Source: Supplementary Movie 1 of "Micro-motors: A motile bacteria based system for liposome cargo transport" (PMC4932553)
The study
The authors mix Escherichia coli RP437 with synthetic lipid vesicles (liposomes) of several sizes carrying gangliosides, glycolipids that bacteria can bind, and test whether the bacteria can act as carriers for them.

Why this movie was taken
It is the reference without cargo, E. coli with no liposomes attached. Cells were grown at 32 °C, resuspended in chemotaxis buffer and viewed in a closed chamber under an optical microscope (40X DIC objective). The image is greyscale, a single panel, with no fluorescent marker. Contrast was enhanced in ImageJ. The blue dot, the number 1 and any line are overlays from the Manual Tracking plugin, marking the position of a cell followed by hand; they are not part of the sample. Scale bar 2 µm. The frame interval is not given and no clock is printed.

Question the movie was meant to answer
How, if at all, do bacteria without attached liposomes move, and what path does the tracked cell take?

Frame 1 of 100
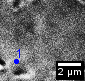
The system is Escherichia coli RP437, a strain widely used as wild type for chemotaxis, suspended in buffer. This is most likely the sample mixed with small unilamellar vesicles rather than the cargo-free reference, because the paper's other five movies fit its captions for cargo-free, large-vesicle, giant-vesicle, surface-held and FRET samples. Small vesicles, typically under 100 nm (PMC10465589), are too fine for transmitted light to resolve, and no separate vesicle signal appears here, so cargo cannot be confirmed or excluded on any cell. In other work, these cells are rods about 1 µm wide and 2 µm long, driven by flagella whose rotary motors run on the proton motive force. Counterclockwise rotation bundles the filaments and pushes a run; phosphorylated CheY switches motors to clockwise, the bundle loosens and the cell tumbles. Water drag stops such a small cell almost at once when thrust ends, so sustained travel requires working motors, whereas an unpowered cell only jitters by Brownian motion.

Here a compact body with paired dark and bright flanks, probably a bacterium near focus, lies just under 1 µm from tracking mark 1, so which object is being followed is not yet certain. Another strongly contrasted body is cut off by the nearby field edge, and a faint, diffuse patch farther into the field may be a cell out of focus. Flagella are too thin to see, and one frame cannot separate swimming, drifting or attached cells. The field spans only about 7 µm, so a cell running at the typical 20 µm/s would cross it in under half a second.

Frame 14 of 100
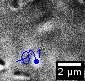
The marked bacterium moves in short, frequently redirected steps, while a second loose cell sets off on a much straighter path. Bacterium 1's track covers about 5 µm but ends only about 1.7 µm from its start. It curls tightly near its origin, then arches away and back, turning mostly in one sense. In other work, E. coli swimming along glass circles with radii of many micrometres, so these sub-micrometre turns fit poorly with steady surface swimming. Flagellar thrust with wobble or tumbles could redirect the cell, but without the frame interval Brownian motion remains possible for it. A bright patch coincides with the mark early and at the end but is offset or faint between, probably because the cell changes depth, making the small loops less certain.

A diffuse bright patch, probably a cell out of focus, lingers beside the cell held at the nearby field edge for about five frames. A long, streak-like body then appears just ahead of it and shifts about 1.7 µm in each of the last two steps, ending with its long axis roughly along its path. If these are one bacterium, its steps are about twice bacterium 1's longest, as flagella pushing a rod lengthwise would give.

The body beside the mark at the start stays put as the track leaves it, so it is not the tracked cell; like its neighbour at the field edge, it is probably attached or stalled.

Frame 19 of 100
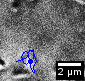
The tracked bacterium goes out and doubles back, so it still explores a small area instead of making a run. It takes two steps of about 0.5 µm, slows to about 0.2 µm as it turns beside the stationary body, then returns almost antiparallel at close to its former pace. It travels roughly 2 µm but ends only about 1.2 µm from its origin. This slow-turn-resume sequence would fit a tumble, with the flagellar bundle loosening and re-forming, but a cell held loosely at the surface could trace it too. Brownian motion stays possible, and the cell's contrast weakens at the turn, so its position there is less certain.

The run-like cell farther into the field goes about another 1.2 µm, its elongated body rounding, and then leaves focus. With its earlier steps it has covered about 4.6 µm in three frames, nearly all net gain. Brownian motion with bacterium 1's step size would typically carry a cell about 1 µm in that time, so if this is one bacterium it is very probably swimming. Uniform flow does not explain it, because bacterium 1 moves on a very different heading meanwhile. The stationary body keeps its place, its contrast broadening slightly, perhaps from rocking or from overlap with the tracked cell.

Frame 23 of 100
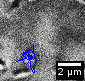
The tracked bacterium circles within ground it has already covered. It moves out about 0.5 µm, slows to about 0.25 µm, turns, then returns at 0.5 to 0.6 µm per frame, travelling nearly 2 µm for a net gain of about 0.4 µm. The turns keep one sense through this small loop, which weakens the free run-and-tumble reading and favours a cell loosely held at the glass, though chance Brownian turns could draw the same loop. A bright flank stays inside the loop and shifts less than the mark, so the body's real excursion may be smaller.

The stationary body beside it tilts back and forth and briefly looks shorter, supporting rocking. A cell at the far edge of the field is compact in some frames and elongated in others, so it probably pivots or tips around one point. In other work, a motor on a stuck flagellum turns the whole body, but loosely attached cells also rock thermally; no steady rotation is evident here.

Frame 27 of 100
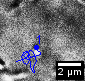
The tracked bacterium makes one quick excursion onto new ground and then nearly stalls. It steps about 0.9 µm, longer than its other recent steps, then covers only 0.2 to 0.3 µm per frame while turning back, reaching a little over 2 µm from its origin. This weakens the idea of a cell held at one fixed point. A brief flagellar push followed by a tumble would fit, but Brownian motion could still produce it: from other work, an unpowered cell this size diffuses roughly a micrometre in a second.

As it slows, the cell gains compact dark and bright flanks, so it has probably risen or sunk into focus, perhaps tilted, since it looks shorter than a rod lying flat. In the last step the bright flank hardly moves while the mark passes toward the dark flank, so the body was probably almost still.

The neighbouring stationary cell holds its place, although its contrast lengthens in the final frame.

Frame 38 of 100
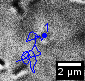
The tracked bacterium abandons its original patch and shifts its wandering to new ground, still without a sustained run. It first backs up about 0.4 µm, reverses to travel about 1.2 µm over two frames, then traces a fresh loop about 1 µm wide, with steps from about 0.2 to 1.1 µm. It covers roughly 6 µm for a net gain of only 1.2 µm, ending about 3.3 µm from its origin. This argues against my earlier suggestion of a cell loosely held at one site: a fixed tether would keep returning it to the same centre. Short flagellar pushes broken by reorientation could produce this path, but so could Brownian motion carrying a free cell.

The cell's sharp paired flanks fade during the loop, so it probably leaves focus or tilts, making the last steps less certain. The neighbouring stationary rod swings from nearly level to clearly oblique without leaving its place, and the far-edge cell lengthens again, supporting attachment with pivoting.

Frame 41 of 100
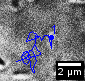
The tracked bacterium lunges out and back almost along the same line, again without building a run. It creeps about 0.35 µm, turns nearly at right angles to move about 1.1 µm in one frame, then retraces about 0.9 µm. It covers about 2.4 µm for a net gain of only about 0.6 µm, ending about 3.7 µm from its origin. A compact bright signal goes with the mark both out and back, so the excursion is probably real rather than a tracking slip. In other work, *E. coli* tumbles turn the cell by about 70° on average, so this near-complete reversal is weak evidence for run-and-tumble; chance Brownian steps remain as plausible.

The neighbouring stationary rod swings from oblique back to nearly level while keeping its place, supporting pivoting about an attachment. At another field edge, an elongated cell appears steeply oriented for one frame, where contrast otherwise lies along the edge; it is probably another pivoting cell, though a passing swimmer is possible.

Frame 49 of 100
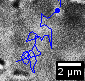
The tracked bacterium leaves its old ground altogether, although it still zigzags rather than runs. It takes steps of about 0.4 to 0.7 µm, covers nearly 5 µm and gains about 2.4 µm, ending about 5.7 µm from its origin. Two pairs of steps are nearly straight, each about 1.1 µm long, but sharp turns separate them. Flagellar pushes with reorientations between them could do this. However, a pure random walk of about 50 steps this size would typically end about 4 µm away, so this distance is no evidence of propulsion. What it does weaken further is a short tether.

A compact bright signal travels with the mark and is strongest midway, then fades, so the movement is real and the cell probably passes through best focus before changing depth or tilt.

The stationary rod tilts obliquely and returns to level without leaving its place, as before. Because it stays put, shifting of the whole sample cannot explain the tracked cell's travel.

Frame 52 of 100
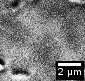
The tracked bacterium swims or drifts out of the field, which shows it is free of any short tether. It turns by roughly 75°, steps about 0.6 µm, and keeps almost the same heading across the field edge, at least 1 µm nearly straight. By then it is about 6 µm from its origin. The turn is close to the average tumble and the straight exit would fit a short run, but two steps in line also occur by chance in Brownian motion. The frame interval would decide: from known diffusion of cells this size, steps of about 0.5 µm need roughly a fifth of a second without propulsion, so much faster imaging would imply working flagella.

The track then disappears because following has ended; that says nothing about the cell stopping.

The neighbouring stationary rod again tilts obliquely and returns to nearly level in place, so it remains attached and pivoting. No other cell clearly enters the vacated area.

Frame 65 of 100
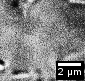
With the tracked bacterium gone, the remaining population splits into cells held in place and at least one that comes and goes. A diffuse bright patch, probably an unattached cell outside best focus, appears just beyond one end of the stationary rod. Over the next few frames it edges roughly 0.7 µm nearer, with a dark flank running obliquely into the rod's own contrast. In the last frame its bright side is gone and only small dark contrast remains at the nearby field edge, so it has probably slid partly out of the field by swimming or diffusion. The combined outline looked kinked; since *E. coli* has a stiff peptidoglycan wall, two overlapping cells explain this better than one bending. The loose cell evidently did not stick to the rod at that point.

The rod keeps its place with only slight tilting, and the compact cell at the nearby field edge barely changes. At another edge, the pivoting cell's contrast lengthens and reorients, from rocking or a passing neighbour. A faint oblique streak on the opposite side in the last frame may be another defocused cell, but its identity and propulsion remain unresolved.

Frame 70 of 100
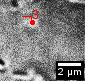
A second followed bacterium, mark 3, moves away from the cell pivoting at the field edge, showing that it is not held there. Oblique paired contrast beside that cell comes first. A diffuse bright body then moves off with the mark, about 0.8 µm, turns nearly at right angles and goes another 0.5 µm, while the edge cell stays behind. Some of the edge cell's earlier lengthening was therefore probably a passing neighbour, although a cell detaching from it would look similar. A right-angle turn falls within the range of tumble angles, but two steps cannot tell flagellar pushes from Brownian motion. The body's flanks blur, and its dark side shifts to the opposite side, so it is probably changing depth as well.

The stationary rod tilts and returns in place as before. Dark contrast stays at the field edge beyond its end, and a diffuse bright body then reappears there, so the loose cell has probably lingered nearby; binding cannot be established. Farther into the field, a diffuse patch shifts about 1.2 and then 1.1 µm on fairly similar headings before vanishing, probably another free cell crossing out of focus.

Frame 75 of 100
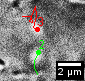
The loose bacterium beside the stationary rod, now mark 2, leaves on the most run-like path so far. It covers about 2 µm over three steps, nearly all of it net gain, and its steps lengthen from about 0.6 to 0.8 µm. In the last frame its blurred body is stretched roughly along its heading, as expected of flagella pushing a rod lengthwise. Propulsion is therefore more plausible here than for mark 1, although three aligned steps can occur by chance. The path bends about 25° per step, probably too tightly for ordinary swimming circles at glass. The rod stays behind, which supports two overlapping cells and argues against firm binding between them.

Bacterium 3 barely moves at first, then shoots out about 1.4 µm, reverses, and retraces about 1.8 µm over two frames before slowing and turning. It nets only about 0.7 µm, so it resembles mark 1. While it returns, mark 2 travels the opposite way, so uniform flow or sample drift cannot explain both movements.

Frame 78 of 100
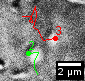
Bacterium 3 now behaves more like a cell alternating pushes and turns, while bacterium 2 has stopped advancing. Bacterium 3 steps about 0.8 µm, slows to about 0.3 µm on almost the same heading, then turns by roughly 65° and covers about 1 µm. Its bright body goes with it, and it nets about 1.7 µm of 2.1 µm travelled. This slow-turn-resume sequence resembles a tumble, in which clockwise motors loosen the flagellar bundle before it re-forms, but three steps are still within reach of Brownian motion.

Bacterium 2 goes unmarked for two frames while its bright body stays within a few tenths of a micrometre, broadening and rounding. Its mark then reappears about 0.9 µm to one side, beside the dark flank, so most of that jump is probably mark placement. The halt weakens my earlier run-like reading; lost thrust, a prolonged tumble or transient contact with the glass could explain it. The rounding suggests tilt or a change of depth. The stationary rod only pivots.

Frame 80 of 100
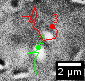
Bacteria 2 and 3 linger near each other, and bacterium 3 changes both heading and tilt. Its bright flank is oblique in one frame and leans the other way in the next, a swing of about 40° or more, while the flank itself moves only about 0.6 µm. Bacterium 2 edges 0.3 to 0.4 µm toward its neighbour, but its flank is nearly round, so no body angle can be read from it. Their centres end about 1.6 µm apart, so brief contact or shared fluid disturbance is possible, but no joining is visible.

A tumble could reorient bacterium 3 in this way, as flagella leaving the bundle twist the body. From known rod diffusion, Brownian motion giving steps near 0.5 µm would usually rotate such a cell 20 to 30°, so the swing is within reach of thermal motion too, and defocus or tilt may exaggerate it.

Bacterium 3's mark draws a hook of two similar turns, but ends almost 1 µm from its bright flank, so the body's path is probably tighter. The stationary rod only rocks, and an oblique streak beside the far-edge cell lasts one frame, probably a passing cell.

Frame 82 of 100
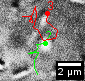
Bacteria 2 and 3 separate without any sign of sticking, and each behaves as an independent, unattached cell. Bacterium 3 moves on after its sharp reorientation: its bright flank goes about 0.8 then 0.6 µm on nearly one heading, so the bend of more than 50° in its marked track is probably mostly mark placement. Its rod axis swings again, and it ends oblique to its travel rather than aligned with it. That weakens the picture of a bundle pushing it straight ahead; uncoordinated flagella, wobble or Brownian motion fit better.

Bacterium 2 first follows in roughly the same direction, then turns by about a right angle, its body shifting about 0.6 µm each time. Its rounder, blurred outline suggests tilt or a change of depth. The bodies go from about 1.7 to 2.2 µm apart, so earlier closeness was probably a passing encounter.

The stationary rod tilts obliquely in place, still attached and pivoting.

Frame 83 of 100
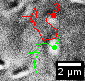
Bacteria 2 and 3 now move side by side in nearly the same direction. Bacterium 3 turns by roughly a right angle and its bright flank shifts about 0.7 µm, while bacterium 2 bends only slightly from its last heading and its bright body goes a similar distance. Their separation stays a little over 2 µm, so nothing suggests binding.

Such matched steps could come from gentle local flow carrying both free cells, including fluid stirred by a swimmer, or from two independent moves agreeing by chance. The stationary rod keeps its place, so the whole sample did not shift. Flow cannot be excluded for this one step, so bacterium 3's sharp turn is weak evidence for a tumble here. Its outline also becomes rounder, probably because the cell tilts or changes depth.

Beside the far-edge cell, an oblique dark and bright streak appears again, probably another loose cell passing, while the edge cell stays put.

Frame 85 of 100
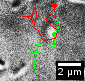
Bacterium 2 approaches bacterium 3, which then probably leaves without joining it. Bacterium 2 turns more than 90° from its last heading, and its body moves about 0.5 and then 0.7 µm in nearly straight steps. Bacterium 3 hardly moves in the first step, so the flank-to-flank gap narrows from about 2.3 to 1.7 µm. Shared flow alone cannot explain that approach, though it may have helped with the earlier side-by-side movement. Flagellar thrust after a tumble could drive bacterium 2, but two aligned steps remain possible by Brownian motion.

Mark 3 then jumps about 1.1 µm toward the field edge, but no clear body lies beneath it, while a single bright body remains at mark 2. Bacterium 3 has probably left focus as it departed; an identity swap between the close cells is also possible, so its jump is weak evidence of propulsion.

The stationary rod tilts more obliquely and its contrast lengthens, but it keeps its place, still attached and pivoting.

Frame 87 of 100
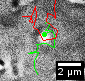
Bacterium 2 pauses and then turns back, while bacterium 3 probably leaves the field. Bacterium 2's bright body barely moves at first, although its mark shifts almost 0.5 µm. The body then moves about 0.7 µm on a heading well over 90° from its earlier approach. A tumble would produce such a stop, turn and restart, but one resumed step is also within Brownian reach.

Mark 3 exits at the edge, where a bright patch appears briefly beside its path. This favours departure over the identity swap I raised before, and shows that the close approach did not leave the two cells bound.

The attached rod now pivots farther than usual, turning from oblique to nearly upright in one sense, roughly 60° over two steps, with its centre nearly fixed. A motor turning against a stuck flagellum could do this, but so could loose thermal pivoting or an overlapping neighbour; continued rotation the same way would favour the motor.

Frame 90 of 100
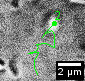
Bacterium 2 reverses and then moves off in a short run-like path, its clearest since it left the attached rod. Its mark first advances about 0.4 µm while its bright body hardly shifts; the cell then turns back almost antiparallel and takes steps of about 0.6 and 0.9 µm within roughly 10 to 15° of each other. Its body blurs during the turn and reappears as a sharper, longer rod lying roughly along its heading. That fits a tumble followed by flagella re-bundling and pushing the rod lengthwise, although a near-reversal is larger than the average tumble (about 62 to 68° in other work, PMC8291660), two aligned steps can still arise by Brownian motion, and relief contrast can distort a rod's apparent direction.

The attached rod first carries on in the same sense past upright, by about 17° over two frames, and then starts to swing back. By its turning point it has rotated more than 100° from nearly level almost without a backward step, and its centre has shifted by roughly half a micrometre, so it swings about a flexible attachment rather than exactly about its middle. One sustained swing that slows and reverses fits a motor on a stuck flagellum that switches direction, but also loose thermal pivoting on such an attachment. Bacterium 3's track is gone because following ended, not because that cell stopped.

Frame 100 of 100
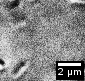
Bacterium 2 completes its run-like departure, going about 0.4 µm on almost the same heading, then turning by roughly 60° and advancing at least 1.2 µm in two steps of about 0.6 µm on slowly bending headings to the field edge. Its bright flank stays compact and strong until the edge cuts it off. It then hooks sideways and its mark ends, but an unmarked body with paired flanks continues from there toward the cell held at that edge, covering roughly 2 µm as it fades. This is probably the same bacterium, still wandering after following stopped.

With the two steps before it, the nearly straight stretch spans about 2 µm over three steps. A re-bundled flagellar push followed by a tumble would explain the advance and the bend, yet the path remains within Brownian reach.

The attached rod swings back by about 65° in three frames, undoing much of its earlier rotation, then holds near 45° to the end apart from one brief rock of 15 to 20°. The reversal rules out steady one-way rotation, but a switching motor and loose thermal pivoting both remain possible. Overall, free cells mostly took irregular, often reversing paths while held cells pivoted; without the frame interval, swimming speeds cannot be given.

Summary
*E. coli* RP437 cells can swim when rotary motors turn flagella: bundled filaments push a run, and clockwise-turning motors loosen the bundle in a tumble (known from other work; flagella are invisible here). In this movie, free cells wandered while others pivoted in place. No clock is printed, so times are frame numbers.

Bacterium 1 looped tightly near its origin (frames 1–27), shifted to new ground (28–38), then zigzagged away and left the field by frame 52. It travelled roughly 25 µm for a net 6 µm. Meanwhile an unmarked elongated body crossed part of the field almost straight (12–15). Bacterium 3 left the neighbourhood of an edge cell (66–70), reversed and turned repeatedly, and probably exited by frame 87. Bacterium 2 left the attached rod in a run-like path (71–75), paused, passed near bacterium 3 without visible joining (78–85), and departed after frame 88. The rod stayed attached throughout but pivoted widely near the end. Free cells probably also moved in depth, since their contrast came and went.

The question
The movie answers this only partly, because it is probably not the cargo-free reference. The paper's other five movies fit its captions for cargo-free, large-vesicle, giant-vesicle, surface-held and FRET samples, which leaves this one as cells mixed with small vesicles. Those vesicles cannot be seen here, so which cells carried any is unknown.

The cells do move: free cells took irregular steps, mostly 0.2–1.4 µm per frame, with frequent turns and reversals. Bacterium 1's path is a tangled, often-reversing walk followed by a zigzag departure. Its mean squared displacement rises about in proportion to frame number, from 0.3 µm² over 1 frame to 4 µm² over 16, as in a random walk. In the movie that best fits the cargo-free caption, tracked cells take similar steps of about 0.5 µm but spread over 26–38 µm² in 16 frames, on long arcs or lines. The frame intervals are unknown and only a few cells were followed, so this does not show that cargo impairs swimming.

What drives bacterium 1 remains open. Bacterium 2 gives the most run-like marked stretches (72–75, 88–91). The body crossing in frames 12–15 covered about 4.6 µm in three steps; if it was one cell, it was very probably swimming. The stationary rod excludes whole-sample drift, and opposing moves by different cells exclude uniform flow as the sole cause.

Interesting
First, the attached rod stayed within about 40° of level for most of the movie, then rotated about 110° in one sense (frames 80–89), swung back nearly 80° (89–93) and settled near 45°. A stuck flagellum with a switching motor could do this, as could a loosened attachment with thermal rocking. The swing is clear; its cause is uncertain. Faster imaging of wild-type cells and *motA* mutants, whose motors are paralysed, would separate these.

Second, within one field some cells wander while at least one probably runs (12–15). This could reflect a mix of working and stalled motors, or different vesicle loads. My confidence is moderate, because the runner was unmarked and partly out of focus. Timed imaging with labelled vesicles and flagella would test it.

Third, free cells came close to others and separated: a loose cell near the rod (61–75), and bacteria 2 and 3 (79–87). If these cells carried gangliosides, the vesicles did not visibly bridge them. I am moderately sure they separated, but contact itself is unproven. Three-dimensional tracking could compare contact times with and without ganglioside liposomes.

